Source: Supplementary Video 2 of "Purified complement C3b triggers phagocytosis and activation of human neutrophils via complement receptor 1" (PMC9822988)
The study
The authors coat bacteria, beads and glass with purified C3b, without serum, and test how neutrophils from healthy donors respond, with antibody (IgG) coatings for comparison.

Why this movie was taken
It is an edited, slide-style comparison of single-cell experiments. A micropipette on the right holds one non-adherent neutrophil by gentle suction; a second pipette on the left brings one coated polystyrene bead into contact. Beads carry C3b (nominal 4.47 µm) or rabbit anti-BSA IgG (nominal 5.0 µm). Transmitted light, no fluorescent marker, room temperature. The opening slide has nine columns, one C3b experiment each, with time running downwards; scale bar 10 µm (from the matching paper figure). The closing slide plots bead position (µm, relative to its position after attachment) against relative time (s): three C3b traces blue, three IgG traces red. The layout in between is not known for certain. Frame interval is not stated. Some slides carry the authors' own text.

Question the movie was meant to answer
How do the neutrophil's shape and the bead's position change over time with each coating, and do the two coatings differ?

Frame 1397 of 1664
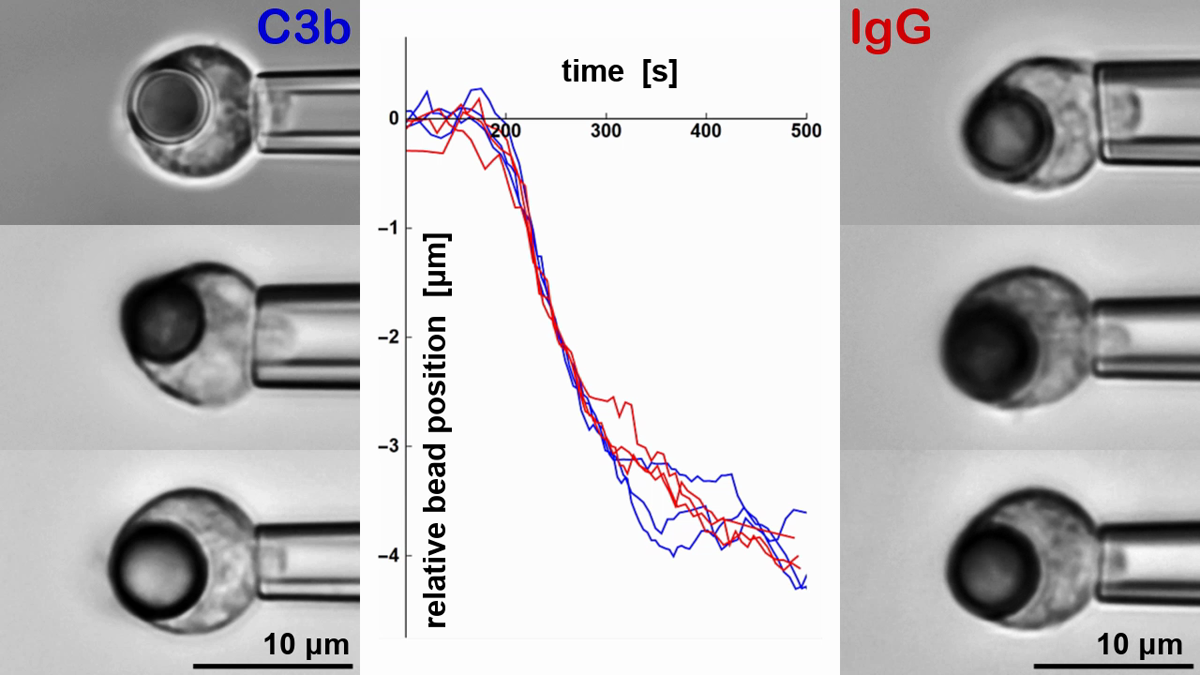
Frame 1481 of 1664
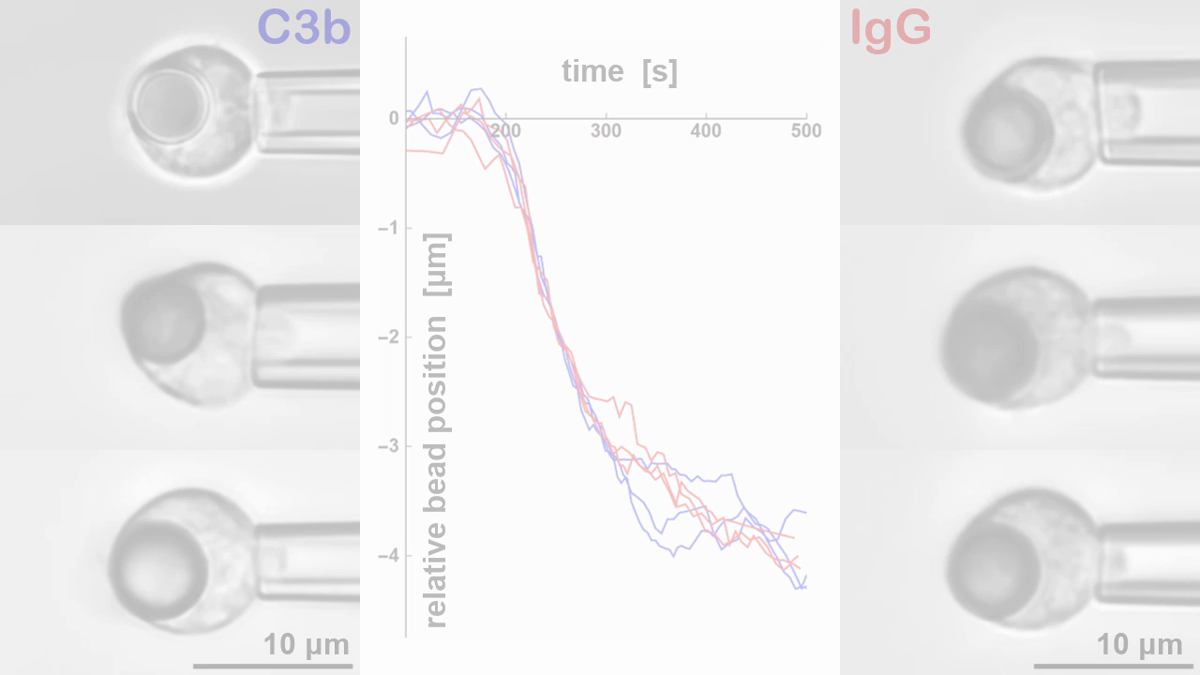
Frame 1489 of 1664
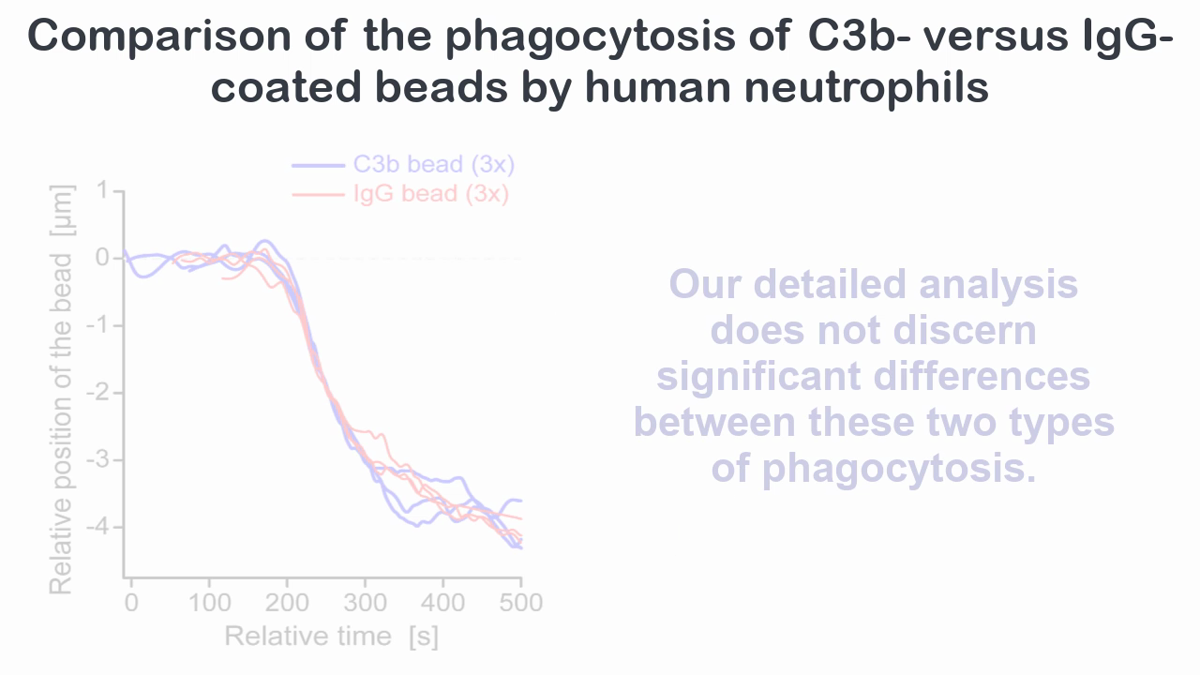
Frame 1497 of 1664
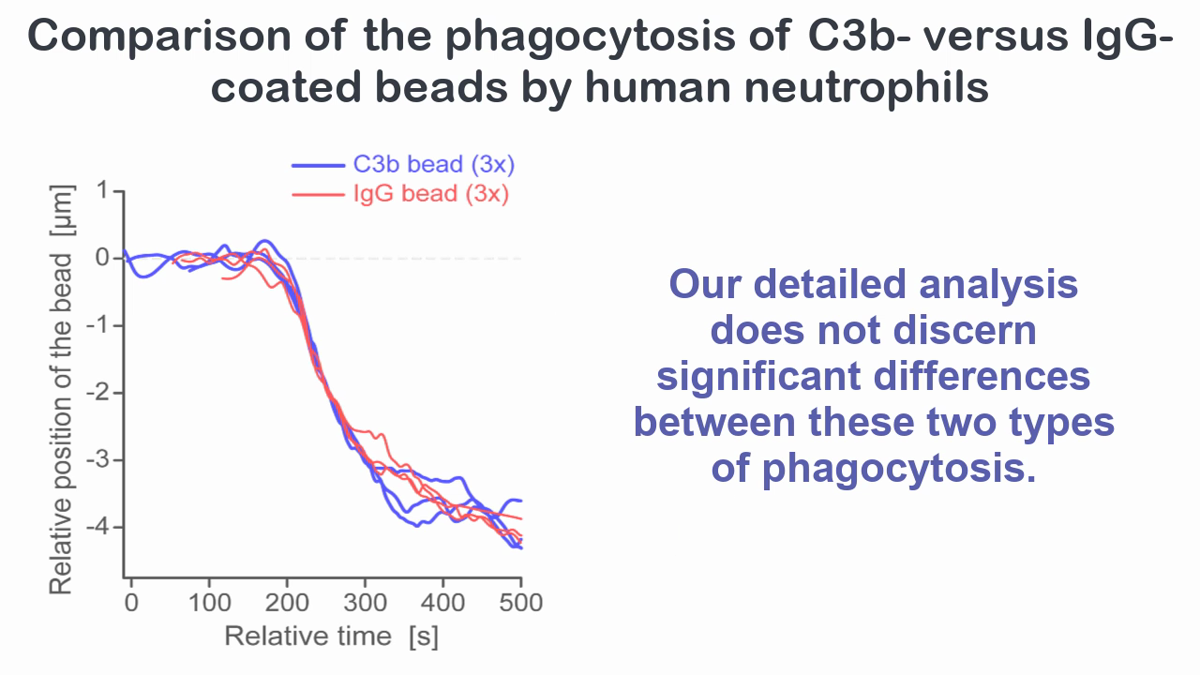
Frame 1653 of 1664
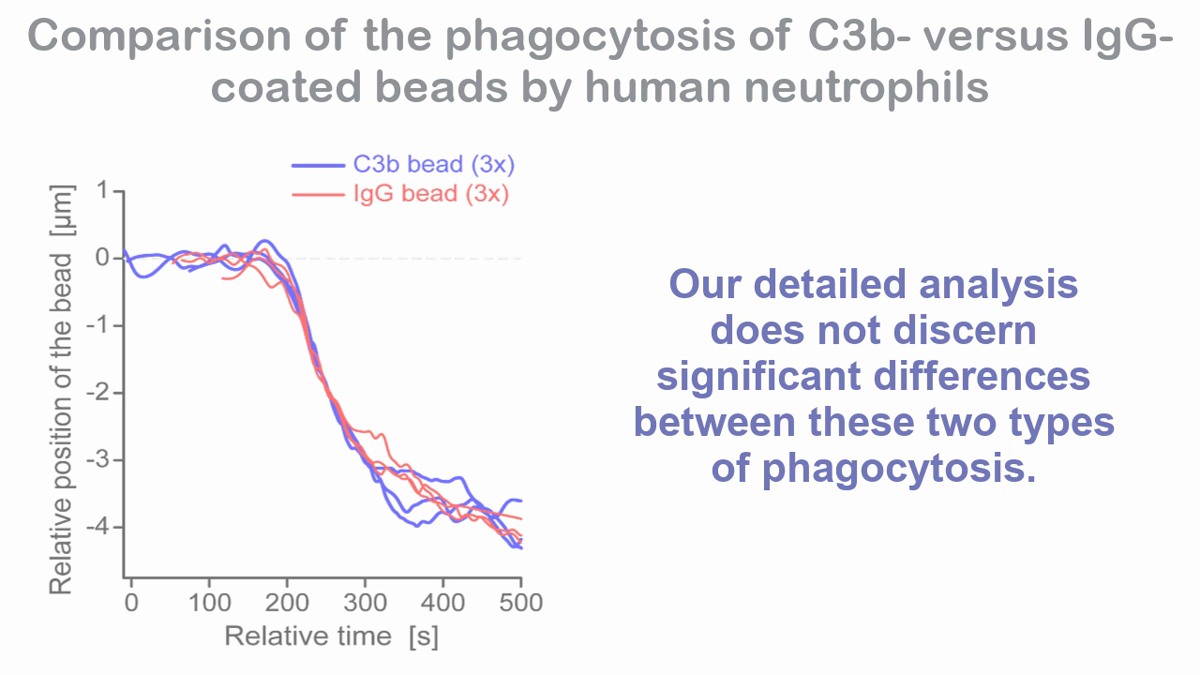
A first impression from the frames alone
A variable waiting time may release a stereotyped pull. Seen: the traces start at different relative times, from about 0 to 120 s, yet all turn inward near 170-200 s and fall at about 0.03 µm/s, so they were probably aligned on the pull. The first paper movie, cited in my notes, indicates that the top C3b cell waited about seven minutes after contact. Inference: binding and pulling may be separated by a threshold-like trigger, such as slow receptor clustering or signal build-up, after which cell mechanics set the pace. Alignment hides the lag, where coating differences would be most likely to appear.

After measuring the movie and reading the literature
Graph alignment hides the wait before engulfment
One of one timed cells held a coated bead for about seven minutes before swallowing it at ordinary speed, but the graph's staggered starts do not measure that wait and its near-identical pulls probably reflect in part how the curves were lined up and chosen.

A neutrophil can bind a particle well before it begins to swallow it. The first reader proposed that the closing graph shows this: variable waits, then a fixed pull. The key tests, several true waiting times per coating set against pull speed, cannot be run: only one of the six plotted cells has a visible contact time, and nothing marks a trigger.

The pattern on the graph is real. All six traces begin between about -10 and 117 s, turn near 170-205 s and fall at about 25-34 nm/s. The C3b curves spread by 22 s just below the start and pinch to 2-3 s near -2 um, as curves slid onto one another in mid-pull would; the IgG curves pinch less cleanly. Two earlier papers with the same assay say their traces were aligned during the inward movement. This paper says 'relative time' and 'typical' trajectories. Alignment here is therefore a strong inference, not a statement I found.

One start can be checked, and it is not contact. The cell of Movie 1, which carries a clock, is the top C3b cell of Movie 2 (correlation 0.96-0.99 in 17 of 21 sampled frames), with the clock about 288 s ahead of relative time. Its plotted trace begins at least about 215 s after contact.

That clock supports the reader's cited wait. Contact came at about 44-56 s, cup and inward motion at about 462-486 s: about seven minutes in one of one timed cells. The film cuts from 62 to 330 s, so re-handling cannot be excluded. The bead then moved in at about 26 nm/s, near the population average.

Across cells the pull is not fixed: Figure 3F speeds, from 35 C3b and 53 IgG cells, run from about 13 to 48 nm/s. Six random cells would agree this closely about 5% of the time, but three C3b cells alone about 31%, so evidence for selection is weak.

The paper times engulfment from first deformation, which omits the wait. It does place a C3b/IgG difference in initiation on coated glass, though C3b spreading is slower there as well. The principle is known: in macrophages, spacing out ligands lengthened contact-to-initiation by about 300 s without significantly changing initiation-to-completion (PMC8175083).

What remains is a caution: the pipette comparison covers motion after onset. Whether C3b cells wait longer than IgG cells needs contact times from the original recordings.

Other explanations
1. Staggered starts are true waiting times: excluded for the one trace that can be checked (1 of 6); untested for the other five, about 0.05 overall. They can serve only as lower bounds.
2. The pull is intrinsically stereotyped across cells: about 0.15. For: all six plotted slopes lie at about 25-34 nm/s, and mean speeds do not differ between coatings. Against: Figure 3F (35 C3b, 53 IgG cells) runs from about 13 to 48 nm/s, SD near 30% of the mean. Six normal draws with those means and SDs span 10 nm/s or less in about 5% of trials, three C3b draws in about 31%. The C3b traces alone are therefore not surprising, and fit windows differ, so this is weak evidence for selection.
3. The seven minutes is partly handling (weak contact or re-contact in the unshown 268 s between 62 and 330 s): about 0.3. If only the continuous footage counts, the quiet bound wait is about 130-155 s.
4. C3b waits longer than IgG in pipettes: about 0.5, untested. On glass, C3b spreading starts later on average, in a different geometry.

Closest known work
Nearest: PMC8175083 (opened, passages). Macrophages with DNA-origami ligands: wider spacing lengthened contact-to-initiation by about 300 s and lowered initiation probability, while initiation-to-completion did not differ significantly. Same: variable wait, unchanged execution, clustering as a cause. Differs: macrophage, Fc-type signalling, no C3b/CR1, no pull-in speed. Left as new here: only one C3b neutrophil with a long visible wait, and the demonstration that its plotted trace starts minutes after contact.
PMC9455874 (opened, passages): neutrophils spread at about 3 um2/s whatever the IgG density. Differs: flat glass, no C3b, no lag found in the passages read.
PMC4466529 (opened, passages): same assay, traces 'aligned for best overlap of the trajectories during the pull-in phase'; similar pull-in rates for two particle sizes. Differs: fungal targets, serum.
PMC3551912 (opened, passages): same assay, axes 'aligned for maximum overlap during the inward movement'. Differs: zymosan, serum.
PMC7948798 (opened, passages): mouse macrophages, CR3 and FcR; not a close match on lag.

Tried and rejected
Waiting times from trace starts: rejected after matching Movie 1 to Movie 2. Flat-stretch length by coating: looks shorter for IgG, but starts are not contact, so dropped. Separate tracing of each curve through the pull: lines overlap, so only envelopes are given. Lag against pull speed: one timed cell only. Lags from the nine filmstrips: no times printed. Matching of the paused caption frames failed (about 0.48) because those out-of-focus frames are not in the clocked segment; neighbours were used. Frame 415 also failed to match (0.46). The bead also shifts sideways and in focus, so the circle fit is noisy (fitted radius 54-74 px).

